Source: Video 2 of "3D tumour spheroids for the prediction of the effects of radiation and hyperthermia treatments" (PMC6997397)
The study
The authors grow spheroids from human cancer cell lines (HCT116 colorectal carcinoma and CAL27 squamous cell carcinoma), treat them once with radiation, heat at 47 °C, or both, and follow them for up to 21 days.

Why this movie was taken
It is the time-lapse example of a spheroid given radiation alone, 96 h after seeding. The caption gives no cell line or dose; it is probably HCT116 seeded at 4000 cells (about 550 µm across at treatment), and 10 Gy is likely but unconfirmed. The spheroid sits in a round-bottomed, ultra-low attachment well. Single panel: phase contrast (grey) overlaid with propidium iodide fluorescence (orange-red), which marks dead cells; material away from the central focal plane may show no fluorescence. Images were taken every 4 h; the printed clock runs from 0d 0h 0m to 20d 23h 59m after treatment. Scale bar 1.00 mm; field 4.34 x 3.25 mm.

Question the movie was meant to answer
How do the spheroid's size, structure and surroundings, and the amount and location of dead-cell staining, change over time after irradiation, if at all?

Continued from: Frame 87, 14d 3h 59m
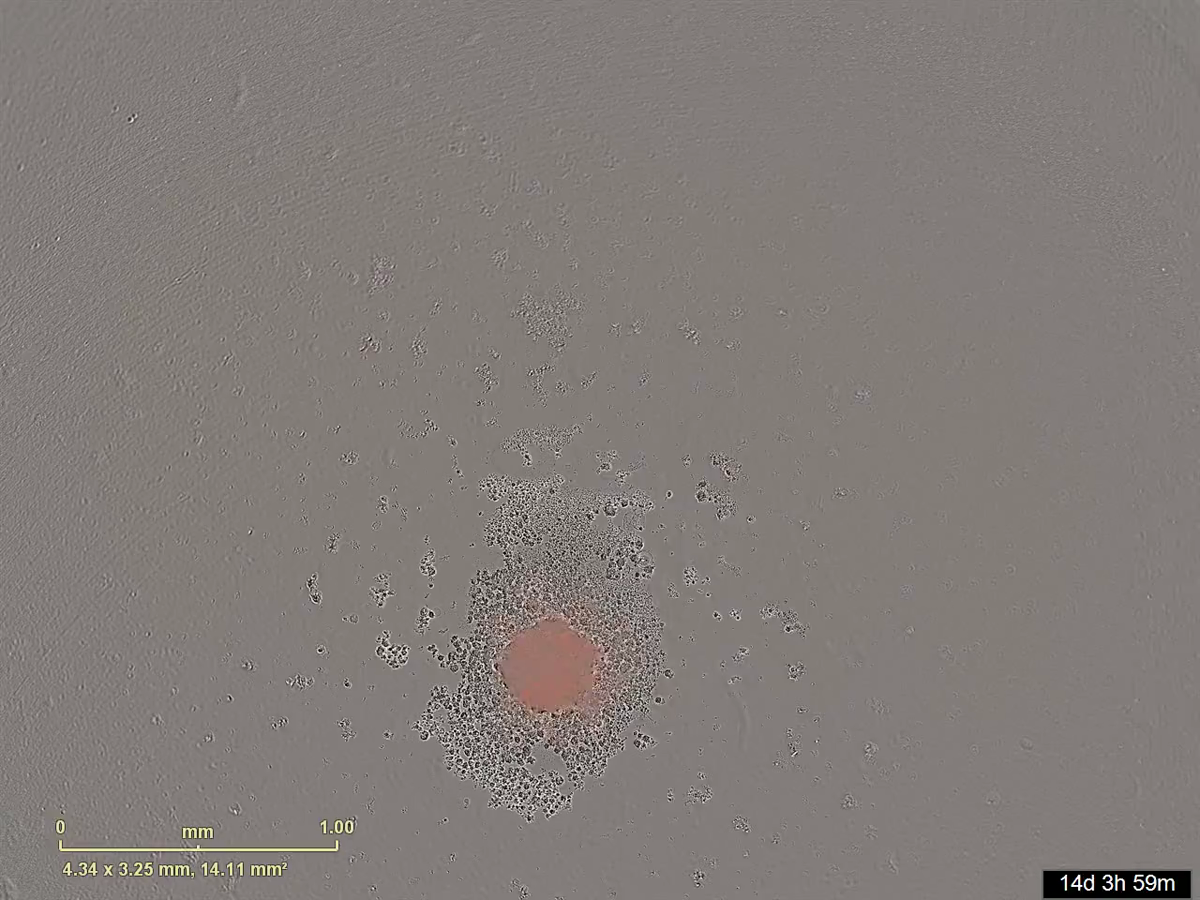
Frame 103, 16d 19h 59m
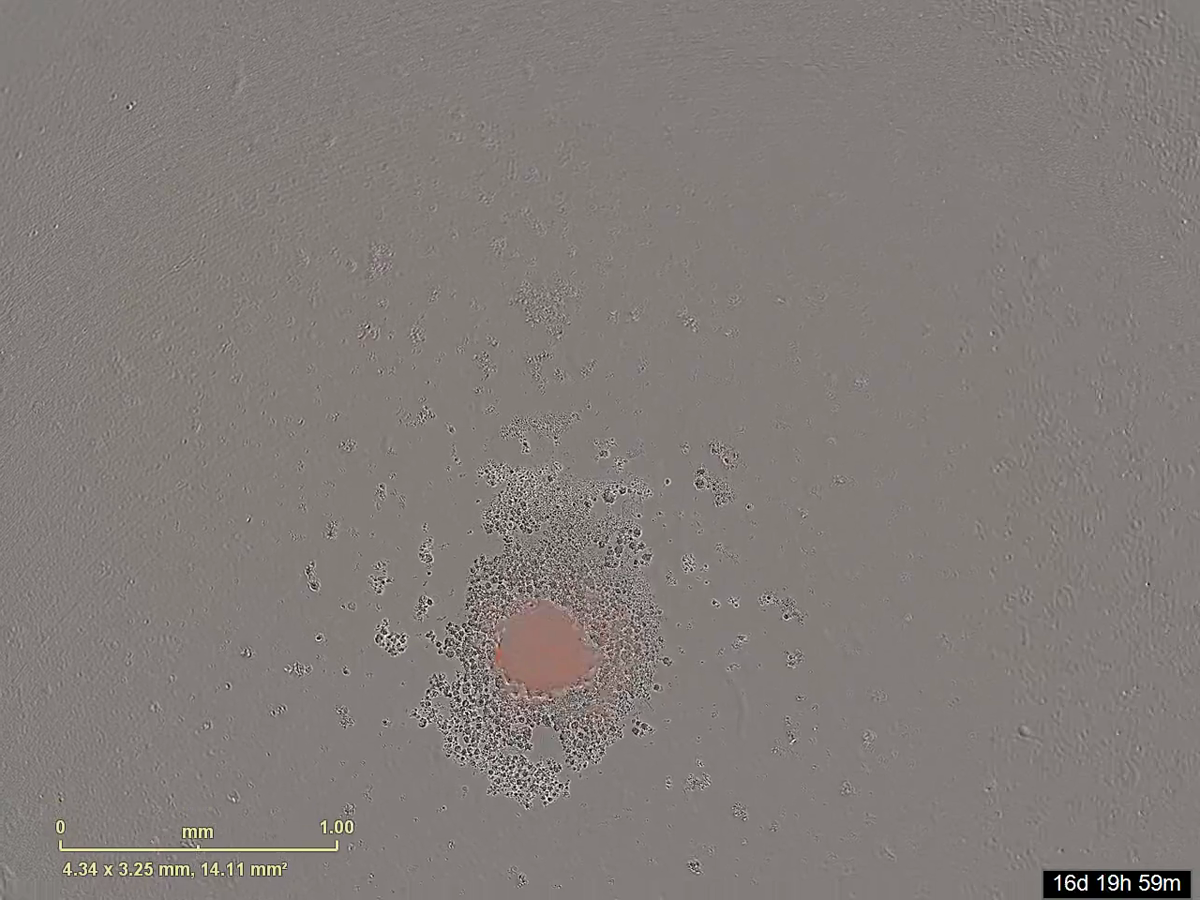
The spheroid's core still neither regrows nor clearly shrinks, staying at about 0.33–0.35 mm over 2.7 days, but its dead cells are becoming unevenly distributed. A small propidium iodide-bright focus emerges at one edge late in the interval, around day 16. It brightens, dims for several hours and is clear again at the end. Cells there may have ruptured recently, exposing DNA that is still intact, though a slight turn of the core could also have brought older dead cells into view.

Over the same period, stain in the inner collar fades on two sides of the core and strengthens on one flank, with little change overall. Breakdown of DNA in long-dead cells probably explains the fading better than recovery, while rupture or movement of dead cells could feed the stained flank. The core ends with a small point on that flank and a ragged lower rim of pale, rounded cells, suggesting continued local loosening.

The gap in the collar widens slightly while the outer outline holds, so some loose cells have probably settled or packed together. The faint flecks in distant clumps persist unchanged, so they show no new death. Neither clumps nor core show outgrowth.

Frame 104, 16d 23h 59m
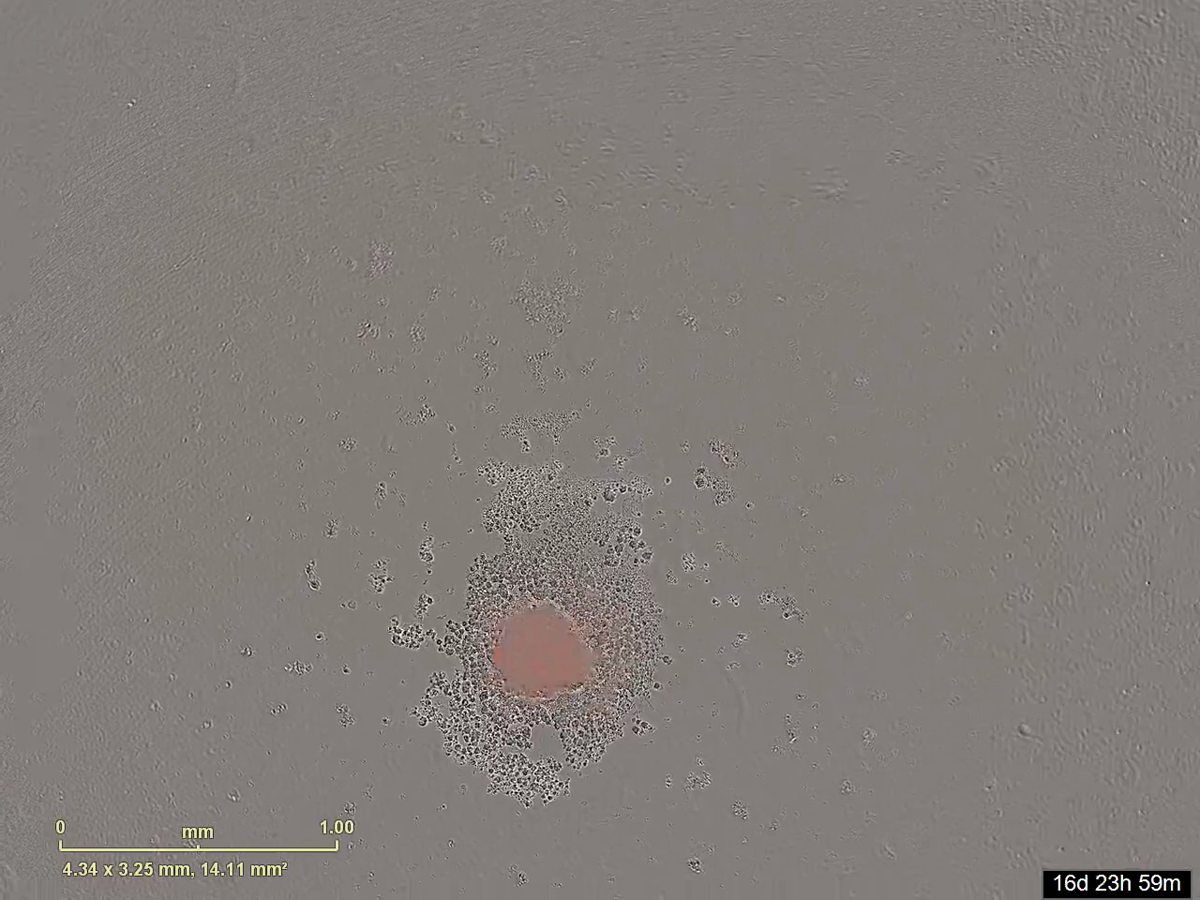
The spheroid's core again neither shrinks nor regrows, staying near 0.35 mm across. Its ragged lower rim of pale, rounded cells gives way to a smoother edge, and its outline becomes blunter and more triangular. Surface cells may have slipped off, but a slight turn or focus change is at least as likely, so the earlier sign of continued loosening there is weakened.

The propidium iodide-bright focus persists at the same edge, which supports a real patch of ruptured cells with retained DNA. The inner collar's stain still favours the opposite flank.

One loose clump shifts about 0.05 mm inward, flattens and reaches the collar, while its neighbours stay put. This is therefore not a moved field. It probably rolled or slid down the curved well and stuck; cell-driven adhesion between survivors is possible but unproven. Its contact adds width to the collar without growth, and the other clumps show no outgrowth.

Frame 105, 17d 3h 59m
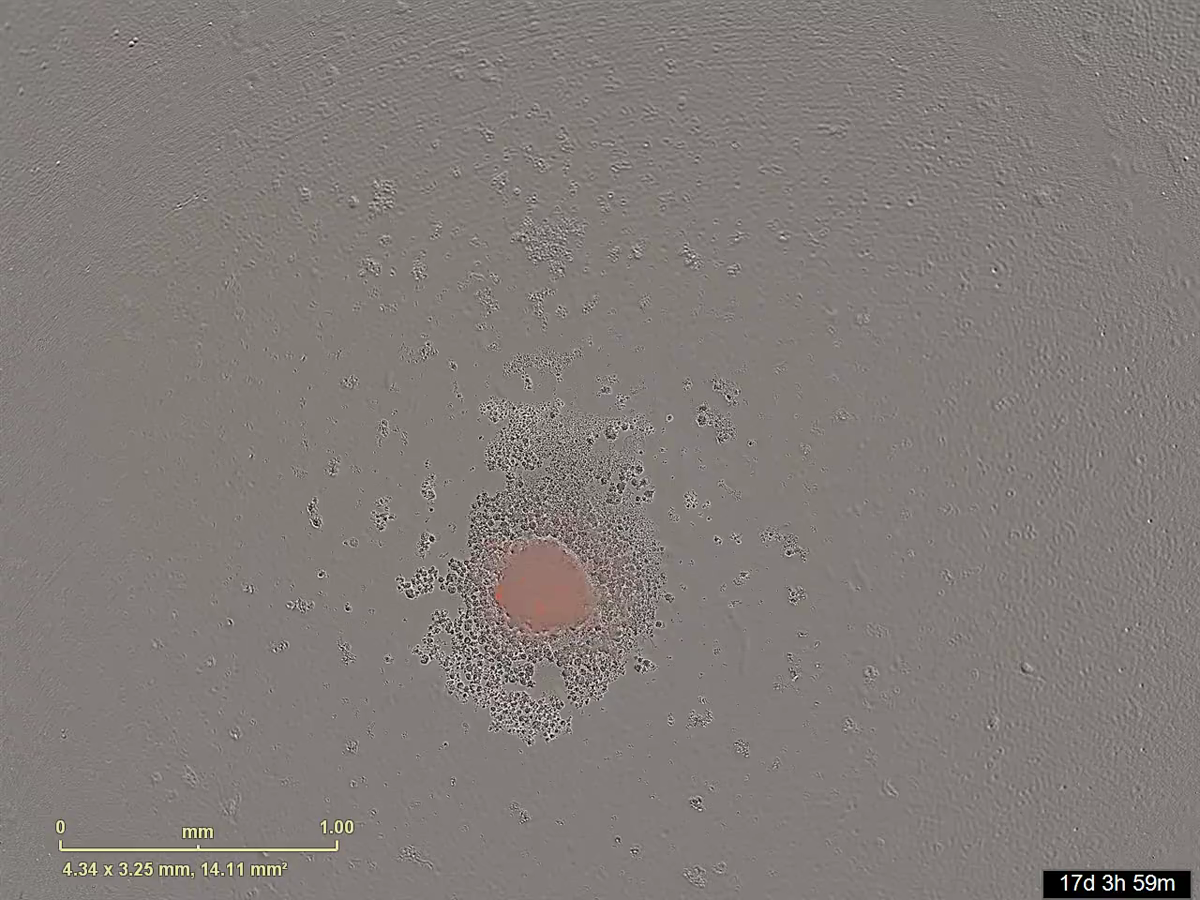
The spheroid's core is still neither shrinking nor regrowing, staying near 0.35 mm across, but a second small propidium iodide-bright spot has appeared inside its outline while the older focus persists at the edge. The older focus therefore looks like a lasting patch of ruptured cells. The new spot could be cells whose membranes failed recently, leaving intact DNA for the dye, or dead cells brought into focus by a slight turn. It appears just as the field jumps, when video coding redraws weak colour, so one time point cannot decide even whether it is biological.

The core's blunt triangular outline has become rounder as its corner toward the stained flank recedes, again too quick and small to show growth or real loss. Stain in the inner collar looks fainter and more even around the core, but it remains strongest on the same flank, so the bias weakens without being lost.

The loose clump stays against the collar, so its contact holds, while other clumps show no outgrowth. Core, collar and clumps moved together by about 0.2 mm, which is not migration.

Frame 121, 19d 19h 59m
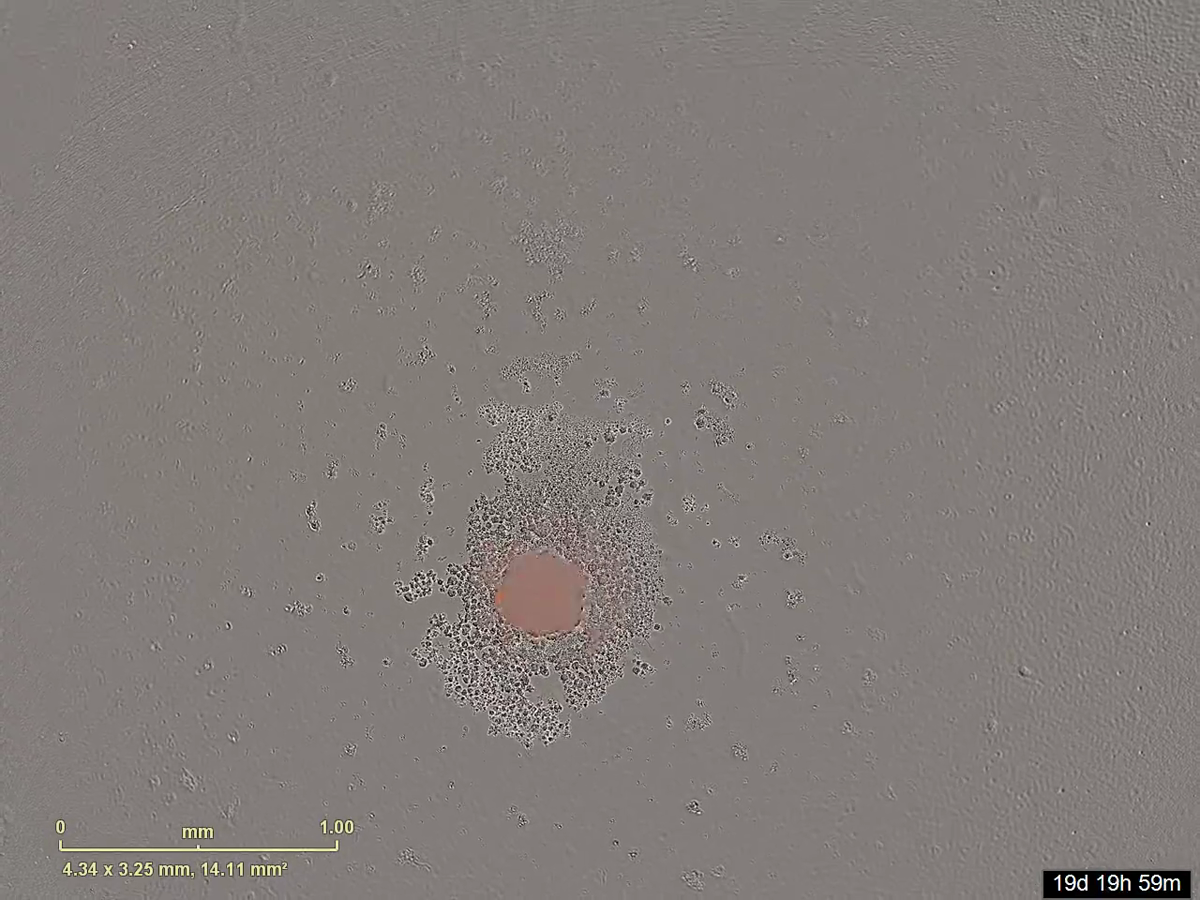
The spheroid's core is probably still eroding very slowly, and nothing is regrowing. It narrows from about 0.33–0.34 to 0.30–0.31 mm over 2.7 days. That small loss is close to measurement error, and overlying cells or slight turning could account for some of it.

Propidium iodide in the inner collar changes little after a small early rise: stained cells surround much of the core and remain strongest on the same flank. There is therefore no progressive spread of death through the collar here, although turnover, with some cells rupturing while others lose their DNA, could leave the total unchanged. The second bright spot inside the core stays exactly fixed for about 16 h and then drops out in one step while the core's outline varies around it. That suggests colour carried over by the video rather than a patch of death lasting that long. The older edge focus varies in brightness but persists, which supports a real group of ruptured cells.

The collar keeps its outer outline and the attached clump stays in place, arguing against bulk shedding. Other clumps do not enlarge, so any survivors, here or in the core, have produced no visible outgrowth nearly 20 days after irradiation.

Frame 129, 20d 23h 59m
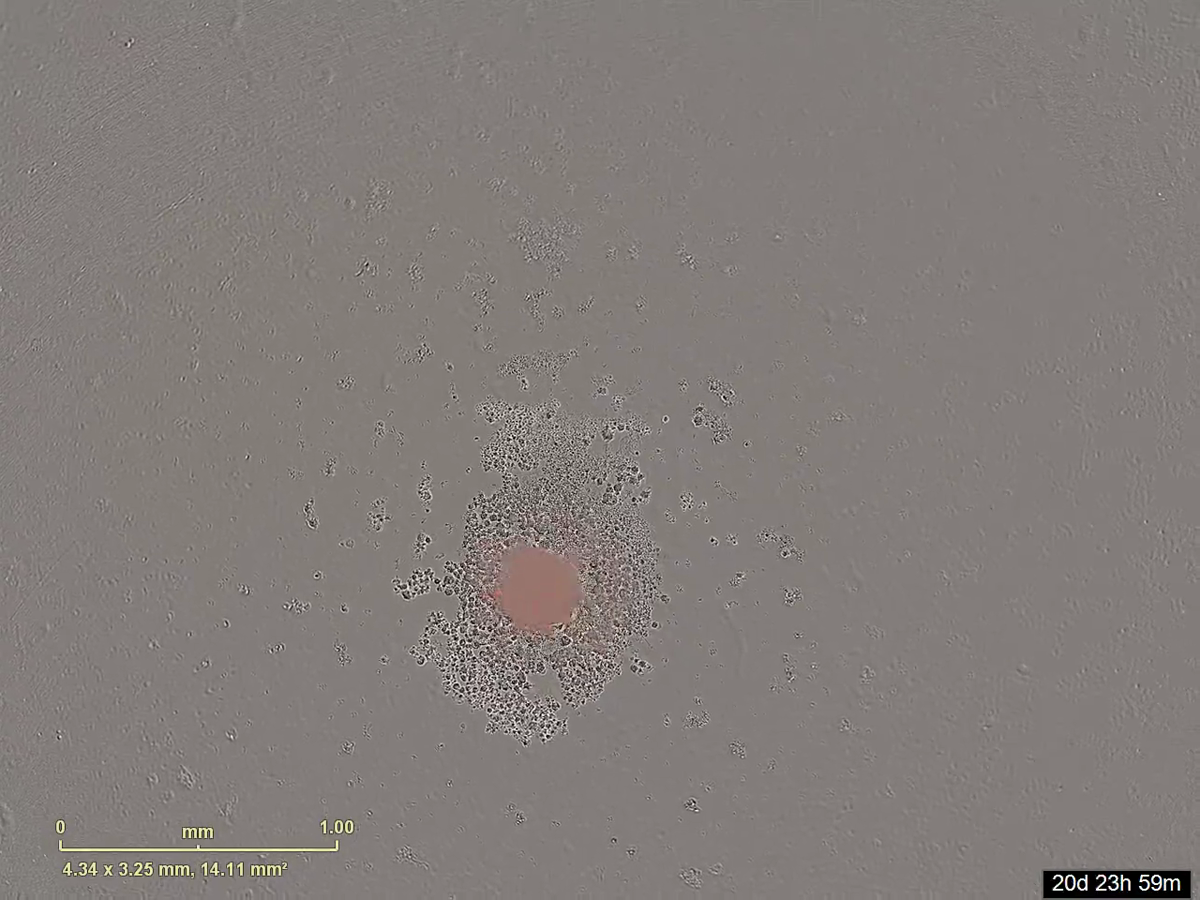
The spheroid ends the 21 days as a small, cohesive remnant with no visible regrowth. Its core is about 0.30 mm across, within error of the last measurement but roughly half its starting width.

The long-lived propidium iodide-bright focus at the core's edge weakens over about the last day, but it remains brighter than the core beside it, with a diffuse stained patch just outside a slightly receded rim. Some of those dead cells have probably come loose or are losing DNA, though a turn or focus change could contribute. Because the focus has dimmed and recovered before, this is not proof that it is ending. It has lasted about five days. Fine stained flecks still surround much of the core, most densely on one flank, so ruptured cells persist in the inner collar, whose outline and attached clump hardly move.

The sequence of arrested growth, shedding and slow erosion fits delayed radiation death. The lack of outgrowth from core, collar or clumps suggests few or no cells still able to proliferate, but cannot exclude dormant survivors.

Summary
The spheroid begins as a cohesive mass about 0.55–0.6 mm wide, without evident propidium iodide signal. Dye marks its interior by 4 h and nearly fills it by day 3. A poorly supplied core and slow dye entry probably explain the early signal and perhaps much of the later rise, to which delayed radiation death may add as damaged cells arrest and fail at division. There is no sustained growth. The surface frays unevenly by day 3 and becomes a partly stained halo by 5d 20h. Total dye signal peaks just before day 7. The halo then scatters within one imaging interval, probably through fluid disturbance acting on weakened contacts, taking about a third of that signal with it. Round cells gather again around the core, probably by settling, and a nearly complete collar forms within about 12 h. The core narrows slowly and steadily, from about 0.41–0.45 mm at day 7 to 0.35 mm by 12d 20h and 0.30 mm by 21 days, while the collar keeps most of its outline. Core staining is brightest around day 10, then weakens until about day 17, more likely from loss of DNA or stained cells than from recovery. Brief changes in the core's edge and faint staining were often reversible, so turning, overlying cells, focus or video coding may explain many of them.

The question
This movie answers the question partly. Size and structure are fairly clear: one intact spheroid (0d 0h) stops growing and frays (3d 4h), loses its halo to a surrounding collar (7d 4h) and ends as a core about half its starting width (20d 23h 59m), without visible regrowth. Dead-cell location is clear only broadly: staining fills the core from about day 3, reaches the halo by 5d 20h and later marks the inner collar, unevenly (14d 4h, 20d 23h 59m). The amount of death is not resolved, because dye access, depth, focus and DNA loss all affect the signal. A companion movie of a spheroid that keeps growing to about 1.4 mm, probably the untreated one, also fills with dye, more brightly, and carries a loose rim of round cells. Dye and fringe alone therefore do not mark radiation damage; the arrest and shrinkage are the stronger contrast. One spheroid of each kind still cannot establish the cause.

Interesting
The core stayed cohesive when the halo scattered around day 7, despite heavy staining. Matrix or lasting junctions may hold even dead cells together. The persistence is clear, the mechanism a guess; collagenase or calcium chelation with controlled shear, plus matrix and E-cadherin staining, could test it.

Some round collar bodies look larger than the starting rim cells, beside much finer material (12d 20h onward). They could be polyploid giant cells after failed division, swollen cells or tight clusters. I am moderately sure of the size range and unsure of the cause. Confocal membrane and nuclear staining, DNA content and senescence markers would separate these.

At 21 days stained cells lie around much of the core, most densely on one flank, while most outer collar cells lack evident dye. The outer cells could be viable, have lost their DNA or be out of focus; newly ruptured cells near the core could also contribute. The pattern is fairly sure, its meaning is not. Collecting both zones for viability dyes, caspase and EdU assays and replating for colonies would also reveal dormant survivors.

